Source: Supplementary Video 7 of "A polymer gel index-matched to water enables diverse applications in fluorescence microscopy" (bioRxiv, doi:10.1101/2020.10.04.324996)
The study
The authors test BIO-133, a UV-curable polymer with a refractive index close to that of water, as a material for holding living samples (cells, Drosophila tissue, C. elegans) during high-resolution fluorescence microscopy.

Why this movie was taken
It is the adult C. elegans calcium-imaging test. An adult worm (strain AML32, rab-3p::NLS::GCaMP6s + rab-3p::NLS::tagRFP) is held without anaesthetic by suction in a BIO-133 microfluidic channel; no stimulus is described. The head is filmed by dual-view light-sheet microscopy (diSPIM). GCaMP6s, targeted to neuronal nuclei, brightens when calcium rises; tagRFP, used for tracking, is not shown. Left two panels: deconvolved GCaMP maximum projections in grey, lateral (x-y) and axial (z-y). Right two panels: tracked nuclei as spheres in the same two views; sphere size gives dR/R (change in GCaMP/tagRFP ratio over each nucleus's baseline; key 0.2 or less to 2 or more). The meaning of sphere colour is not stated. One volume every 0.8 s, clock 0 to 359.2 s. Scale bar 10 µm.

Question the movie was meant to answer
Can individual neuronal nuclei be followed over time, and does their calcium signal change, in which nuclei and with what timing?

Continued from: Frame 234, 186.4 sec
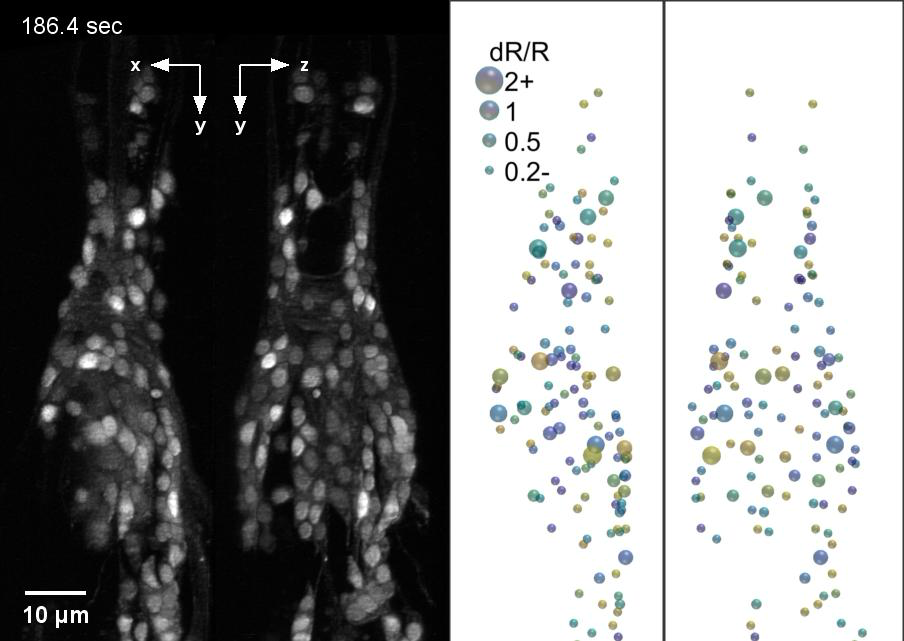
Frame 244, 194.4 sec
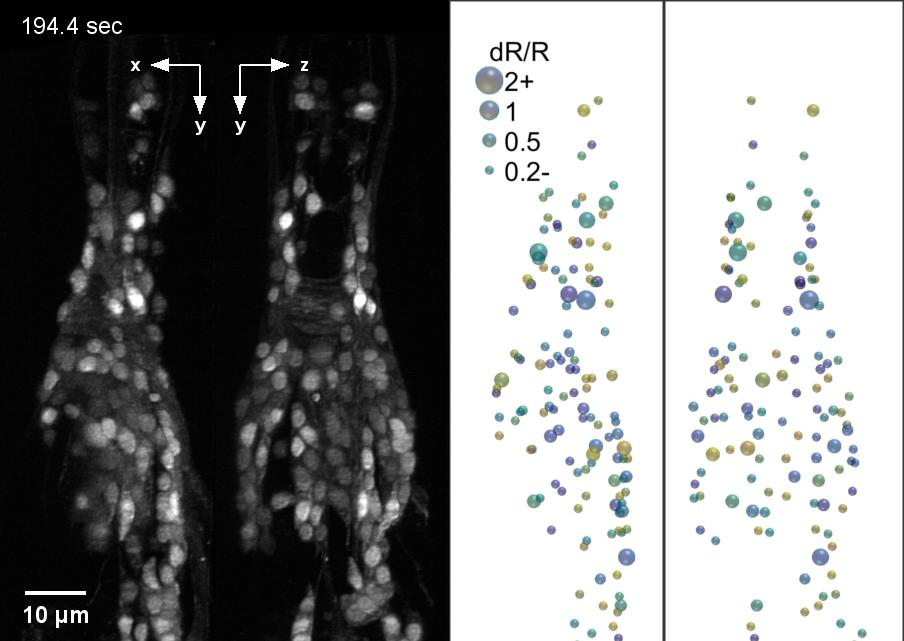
The ensemble behind the nerve ring collapses, the rear ventral pair starts up, and a neuron beside the ring switches on. Over roughly 187–194 s, the flank cell falls from about 0.9 dR/R to 0.3, the strongest dorsal cell from 0.8 to 0.25, and their neighbours to about baseline. Staggered recruitment thus ends in a largely shared withdrawal, suggesting common loss of drive. One rear ventral nucleus leaves baseline at about 190 s and its partner at about 193 s, reaching 0.4–0.5, so the swap seen at about 42 and 120 s repeats.

A nucleus at the front edge of the ring rises from low dR/R, clear by about 190 s and near 1 by 193 s. The strongest anterior nucleus, at the matched position across the midline, recovers to about 0.9, so the two may be partners. The new cell's GCaMP brightens strongly, and a thin forward process becomes visible, which supports real calcium entry spreading through the cell.

Ring fibres brighten first, at about 188–190 s, then fade partly as the nose moves back about 1 µm. As at 44 and 116 s, this accompanies both shortening and the group swap. Neurite calcium fits, but deformation remains possible. The nose nucleus rises to about 0.4; it moves most, so this is less certain.

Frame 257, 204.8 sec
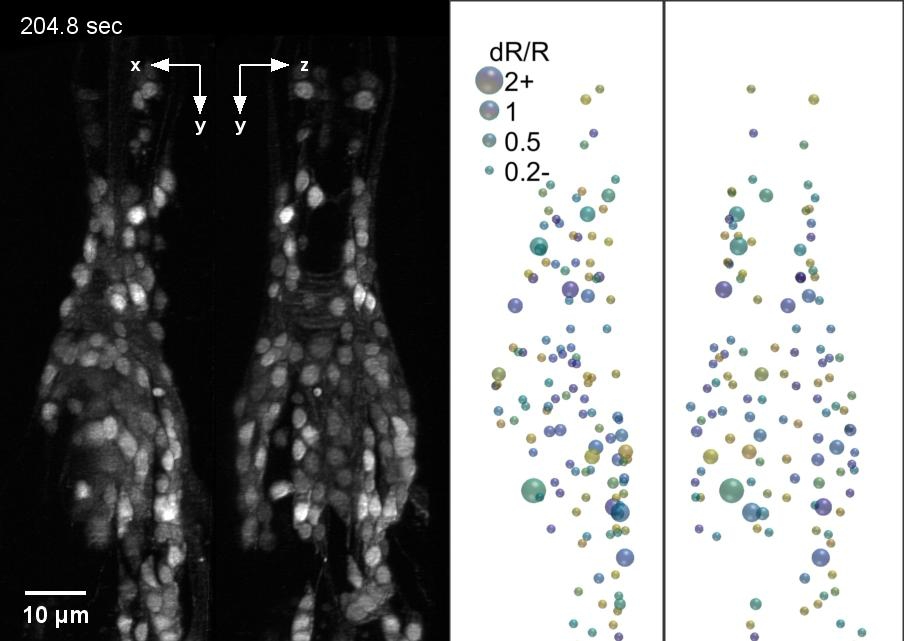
Drive moves into the rear ganglia. The rear ventral pair climbs together from about 0.4–0.5 dR/R to 1, and the dorsal rear nucleus climbs from about 0.6 to past 1 by 200 s with clear GCaMP brightening. These three cells also rose together at about 44–60 s, so this combination recurs. The lateral nucleus at the ring follows more slowly to about 0.7, as it did after the pair's rise at 124 s. The cells behind the ring stay at baseline, completing the swap.

The neuron that switched on at the ring's front edge loses calcium by about 200 s, dropping from near 1 to about 0.5 as its GCaMP dims. Its opposite neighbour stays near 0.8–0.9, so if they are partners, their drive is not fully shared.

Most of these gains begin before the head lengthens abruptly after 203 s, when the nose advances about 1.4 µm. The dorsal rear nucleus moves forward by about 0.8 µm, while the ventral pair hardly moves, so the tissue stretches unevenly. The dorsal nucleus's last jump, to about 1.6, may therefore include a motion effect, although its earlier rise looks real.

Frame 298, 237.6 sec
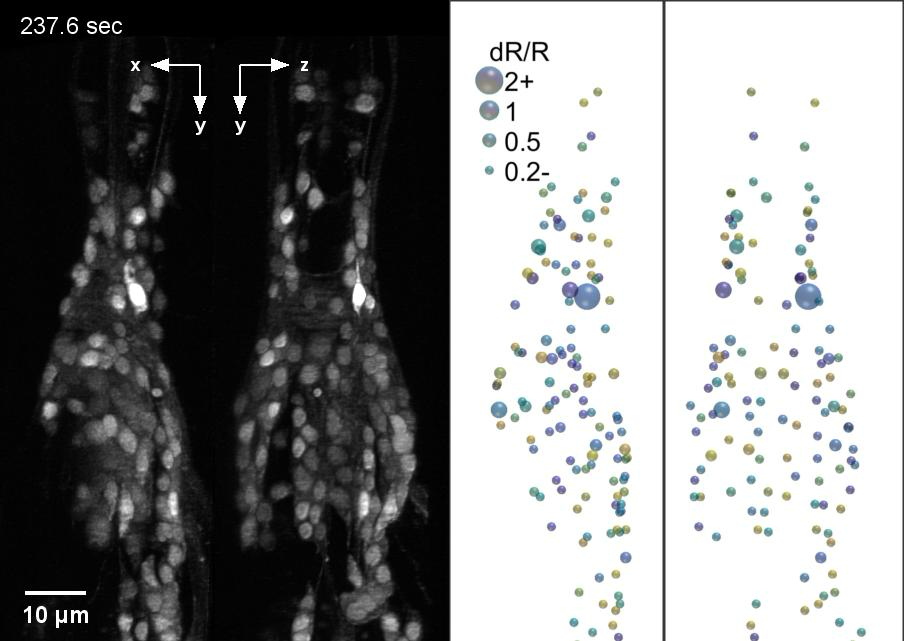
Activity leaves the rear ganglia and concentrates in one neuron at the front edge of the nerve ring. The rear ventral pair peaks at about 208 s and falls to half by 216 s and to baseline by about 225 s. The lateral ring nucleus goes down with it. The dorsal rear nucleus stays above 1 dR/R to about 217 s, with matching GCaMP brightness, then falls to near baseline by 227 s. That persistence makes real calcium entry more likely than motion.

The ring-edge neuron, the one active at 192 s, climbs from about 0.6 at 216 s to near 2 at the end. Its forward process and a short one toward the ring light up, consistent with calcium rising through the whole cell. This shape would fit a sensory neuron with dendrite and axon, but that is a guess. Its opposite neighbour stays between about 0.6 and 0.9, so the extra drive is one-sided.

One dorsal ganglion cell rises slowly to about 0.6, but its usual companions stay at 0.2–0.4, so the group behind the ring is only weakly recruited this time. Two long-active anterior nuclei weaken modestly. The nose shifts back only about 0.5 µm, too little to explain these changes.

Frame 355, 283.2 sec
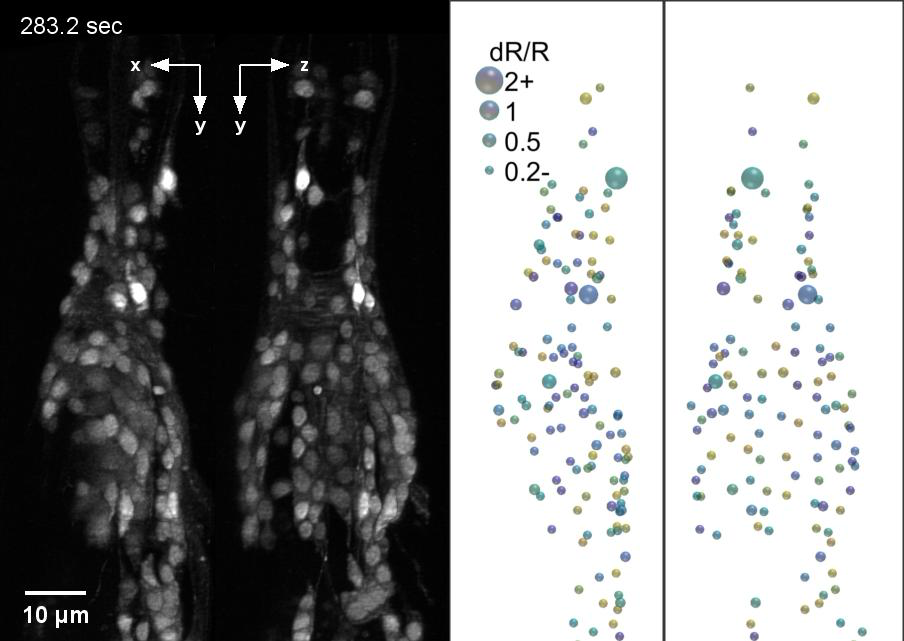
The rear ventral pair has a fresh episode, then a neuron far forward in the head switches on. As the one raised dorsal cell falls to baseline at about 243–249 s, the two rear nuclei begin to rise together, pass 0.5 dR/R by about 250 s and peak near 1.3 at 262 s, then fade to about 0.3 by the end. GCaMP brightens with them, and the lateral ring nucleus again follows to about 0.6. This is the same pair and follower as in earlier episodes, so shared input to left-right partners is well supported.

As the pair fades, an anterior neuron beside the pharynx climbs from about 0.4 at 266 s to about 1.5 by 275 s and stays there. A thin process toward the nose lights up with it, as in the ring-edge neuron, suggesting cell-wide calcium entry. Many anterior ganglion neurons are known to be sensory, so this may be one, but its identity and trigger are unknown.

The ring-edge neuron declines slowly from near 2 to about 1, and the long-active anterior nuclei weaken further, one to baseline; the steady core was therefore not permanent. The nose nucleus flickers to about 0.4–0.5 without clear GCaMP brightening, while the nose extends about 0.6 µm, so motion may contribute.

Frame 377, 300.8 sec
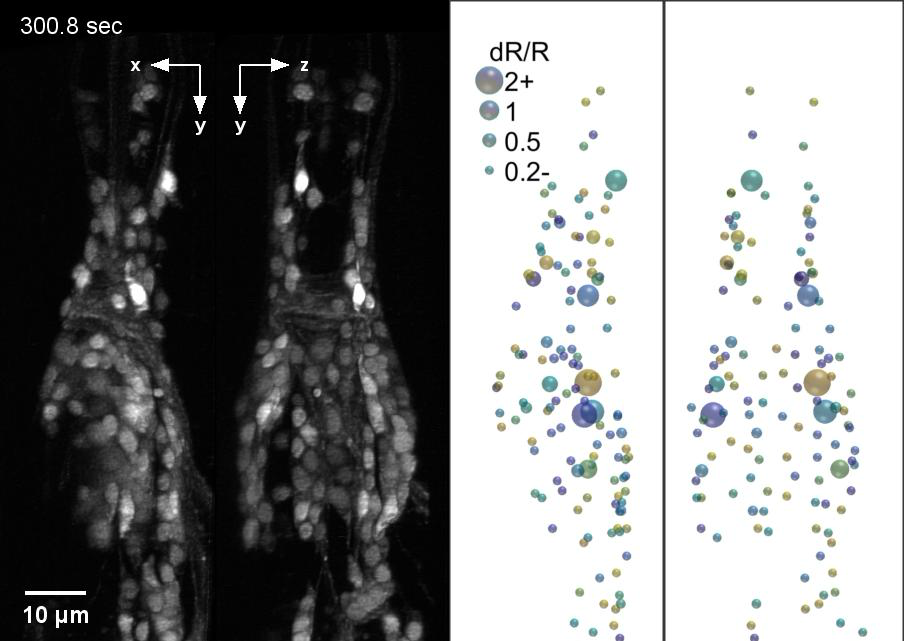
The network enters its strongest shared activation so far, in the ganglia behind the nerve ring. It is preceded by a brief rise in the group behind the ring: one dorsal cell climbs from about 286 s to 0.8 dR/R at 295 s, its companions to about 0.4, and all fall by 300 s. As they fall, two nuclei at matched positions across the midline ignite together, passing 0.5 at about 294 s, 1 at 297 s and reaching about 1.6–1.9. A third nucleus just ahead rises from 296 s, also to near 1.9, and another farther back joins last, reaching 1. GCaMP brightens strongly around the pair, supporting real calcium entry. Close but staggered onsets suggest common input reaching cells with different thresholds; a switch of motor command is possible but unproven.

Ring fibres brighten from about 294 s and peak near 297 s, then dim while nuclei keep rising. A process running back from the ring also becomes visible. The nose moves back and forth by only about 0.5 µm, so fast neurite calcium, accumulating more slowly in the nuclei, now looks likelier than deformation alone.

The forward anterior and ring-edge neurons stay above 1, so recruitment adds to their activity. The ring-edge neighbour returns near baseline.

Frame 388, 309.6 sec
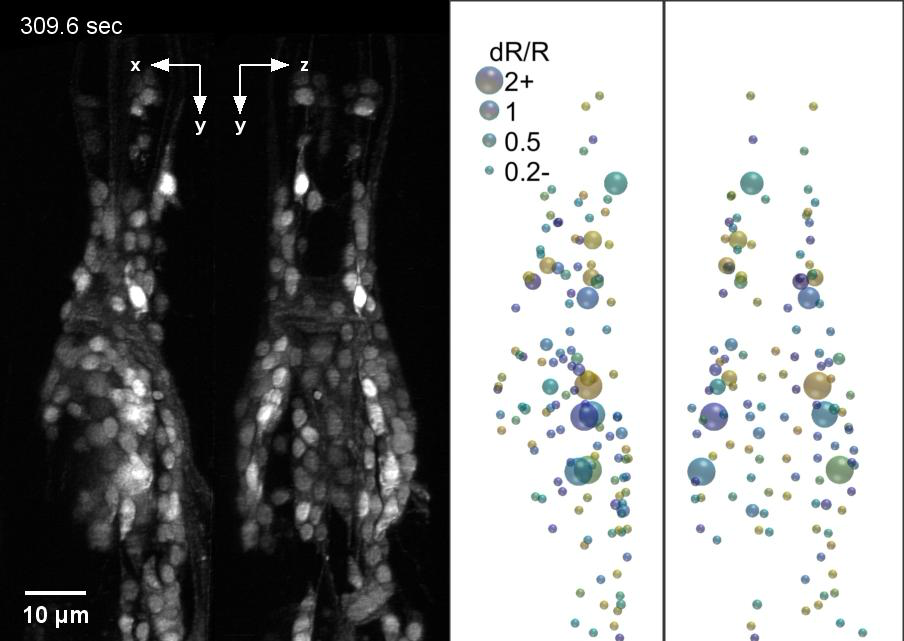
The shared activation spreads backward and forward and becomes more bilateral. The rear ganglion nucleus that joined last climbs from about 1 dR/R to 2 by 307 s, and the nucleus at the matched position across the midline follows, from under 0.4 at 300.8 s to 1 by 304 s and 2 by 309 s. GCaMP brightens around both, supporting real calcium entry. Their staggered onset but similar final level suggests left-right partners with common input, perhaps strengthened by coupling.

The pair ahead of them and the third nucleus hold near 2, so their drive persists. The third cell's possible opposite partner reaches only about 0.7. Several cells at and ahead of the ring also join, one rising from 0.4 to 1 and two to about 0.7. Most of this ensemble, including both pairs, was high in the first seconds of the recording and silent between, so the same state has probably returned. In other restrained worms, reverse-command neurons form such co-active clusters (PMC13661047); this could be that state, but identities are unknown.

The strongest ring-edge and forward neurons barely change. The nose retracts about 0.8 µm, but the rear ganglia hardly move, making motion an unlikely cause of the rear gains.

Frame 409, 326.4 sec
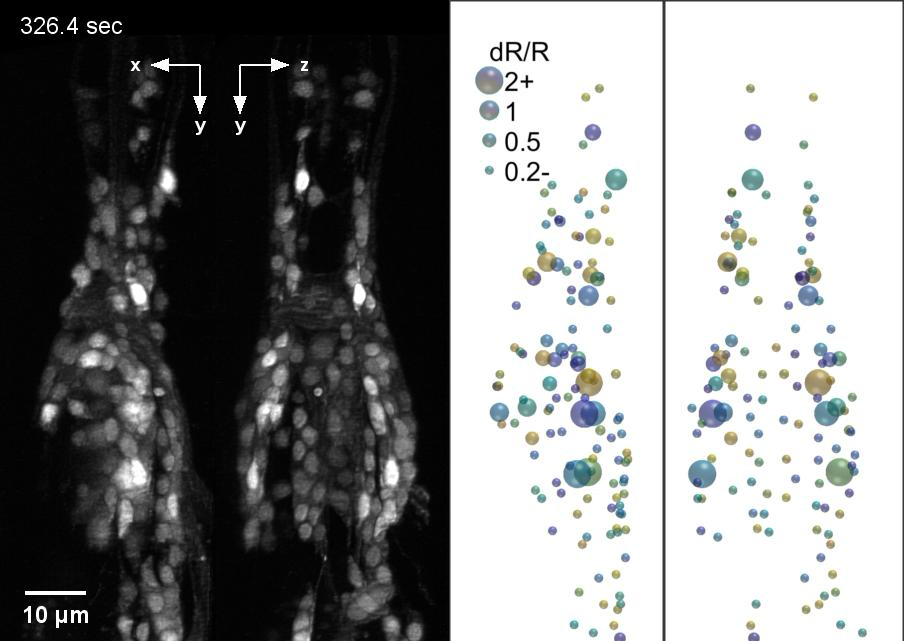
The shared activation settles into a plateau and the group behind the nerve ring comes on alongside it. The rear pair stays near 2 dR/R and the cells ahead of it ease only slightly. Seventeen seconds of high calcium fits sustained depolarisation, perhaps a prolonged command state, with slow nuclear clearance helping. An anterior member of the ensemble peaks near 1.3 at about 318 s, and a pair just behind the ring reaches about 0.7.

Two cells near the outer, probably dorsal edge of the mid ganglia gain calcium, one from about 312 s and the other from about 318 s, both reaching about 1.1. A cell on each flank behind the ring follows to about 0.7. These are the cells that alternated earlier with the rear ventral pair, which stays at or returns to baseline. Their cycle therefore continues on top of the new state, so they may receive separate input.

The forward neuron holds and the ring-edge neuron declines slightly. The nose extends about 1.5 µm only after 325 s, so motion does not explain these gains. A nucleus near the nose, different from the doubtful one seen before, jumps to about 1 at 321 s with a clear GCaMP increase and then eases, so this may be a real transient.

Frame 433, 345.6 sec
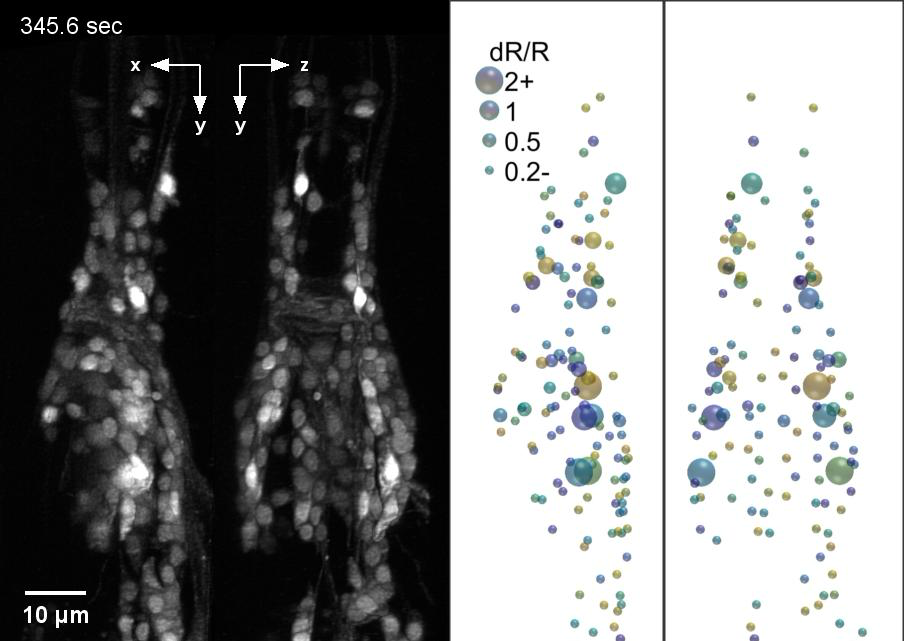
The core behind the nerve ring weakens and then fires up again, while the dorsal group does the opposite. From about 328 s to 339 s, the third nucleus falls from 2 to about 1.2 dR/R and the mid-ganglion pair loses some calcium on one side. The rear pair's spheres stay at the top class, but its GCaMP dims too. By 345.6 s the third nucleus is back at 2 and the rear pair brighter, so the plateau was probably sustained by renewed drive and not by slow nuclear clearance alone.

The two dorsal cells and the flank cells behind the ring gain calcium through that dip, to about 0.8–1.3, then fall to about 0.4–0.5 as the core recovers. Opposite changes in four cells make it unlikely that the core simply excites them; separate input or inhibition is possible.

Ring fibres brighten sharply at about 341–343 s, just as the dorsal group starts to fall. The nose draws back about 1.5 µm from 339 s, with most of this after the brightening starts, and the rear ganglia hardly move. This again favours fast neurite calcium linked to a change of state or motor output.

The nose nucleus that jumped at 321 s fades, and its GCaMP falls with it. The ring-edge neuron dips to about 0.8 and recovers with the core, while the forward neuron holds.

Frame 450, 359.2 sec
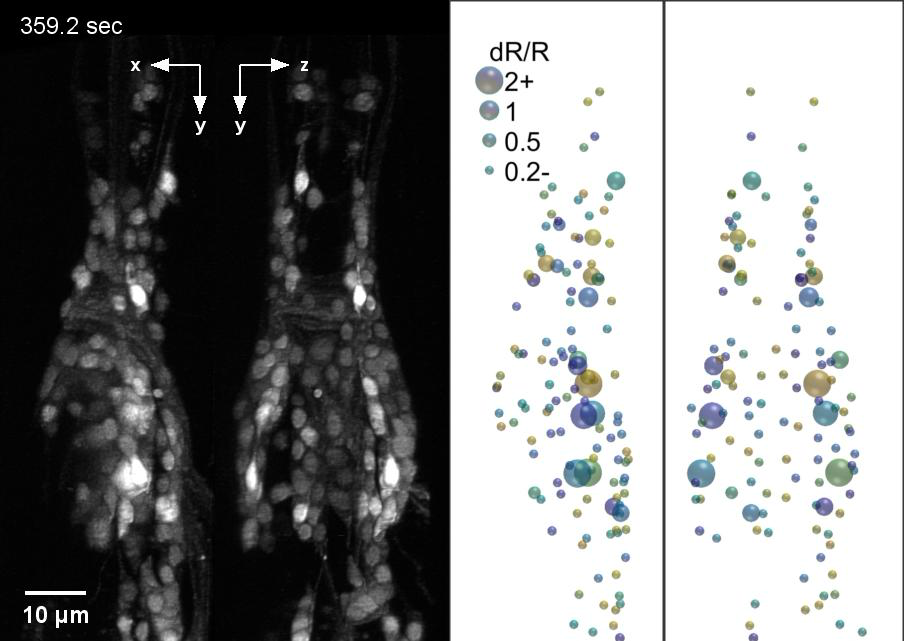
The shared activation behind the nerve ring holds to the end, and the rear ventral pair joins it for another episode. The third nucleus and rear pair of the core stay near 2 dR/R, and the mid-ganglion pair stays near 1.6–2. As the dorsal and flank cells sink to baseline by about 352 s, the two rear ventral nuclei rise together from about 347–349 s to about 1.1–1.2, brightening in GCaMP, which supports real calcium entry. They lie almost symmetrically about the ventral midline and have moved together throughout, so they are probably left-right partners with common input. The swap between dorsal group and ventral pair thus continues even while the core is on, which suggests a separate switch acting alongside the larger state.

The forward neuron eases to about 1.1 and the ring-edge neuron barely changes.

Ring fibres dim between about 346 and 353 s, while the nose is still held back, and the nose extends about 1.2 µm only after 357 s. The fading therefore does not simply follow head shape, which favours neurite calcium. Nearly a minute of core activity suggests a sustained network state, possibly a motor command, but neither cell identities nor behaviour confirm that.

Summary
Neurons in the worm's head signal largely by graded depolarisation, known from other work to admit calcium, and nuclear GCaMP6s gives a smoothed report of it. Without a described stimulus, a changing minority of neurons was active. The recording opened with an ensemble of ganglion neurons, largely opposite pairs, that decayed together over about 45 s. Two smaller groups then took turns: a rear ventral pair (active at about 0–25, 42–90, 122–145, 192–218, 249–282 and after 348 s) and a mainly dorsal and flank group behind the nerve ring (about 15–40, 92–120, 153–192, briefly near 295, and 318–346 s). Several anterior neurons stayed raised for minutes, then weakened. A neuron at the ring's front edge climbed after 216 s, and one farther forward after 266 s; both were still raised at the end. From about 293 s, the opening ensemble switched on again and held to 359.2 s. Shared input, coupling or a relay could produce the pairing, and mutual inhibition the alternation. A motor-command state is plausible but unproven. The head also lengthened and shortened slightly, probably through muscle activity.

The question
The movie answers yes for timing, and partly for identity. Nearly all nuclei can be followed across 359.2 s, because spheres keep consistent relative positions despite head movement. Their calcium clearly changes, and in most strongly changing cells the GCaMP image follows the ratio closely. Opposite nuclei behave alike: left-right members of the main pairs rise and fall together almost perfectly, though each was tracked separately. Timing is clear to within seconds, but 0.8 s sampling and slow nuclear signals hide fast events, and the largest spheres are capped at 2. Cell names are not given and tagRFP is not shown. One nose nucleus and one cell behind the ring change with head position and not with GCaMP, so motion probably explains them.

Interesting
First, the late state is probably a return of the opening one. The same pairs are raised at 0.0 and 359.2 s and sit at baseline from about 80 to 290 s. I am confident of the overlap, but not of its function. In other restrained worms, reverse-command AVA and forward-linked RME neurons alternate as large clusters (PMC13661047), and left and right AVA behave alike (PMC8439659). NeuroPAL identities, longer recordings and silencing candidate command neurons would test it.

Second, the rear ventral pair and the dorsal group alternate repeatedly, even while the late ensemble is on. They could be head motor neurons for opposite bends: SMDD and SMDV are anticorrelated in restrained worms (PMC13661047) and have ventral and dorsal cell bodies respectively (PMC4854516). The alternation is clear; the names are a guess. NeuroPAL and SMD silencing would test it.

Third, ring fibres brighten as the dorsal group switches off, near 44, 118, 190, 297 and 343 s. Head shortening accompanies most of these but not the strongest, at 297 s, so neurite calcium at the change of state fits better than deformation. Confidence is moderate. Ratiometric cytosolic GCaMP with muscle calcium imaging would separate them.

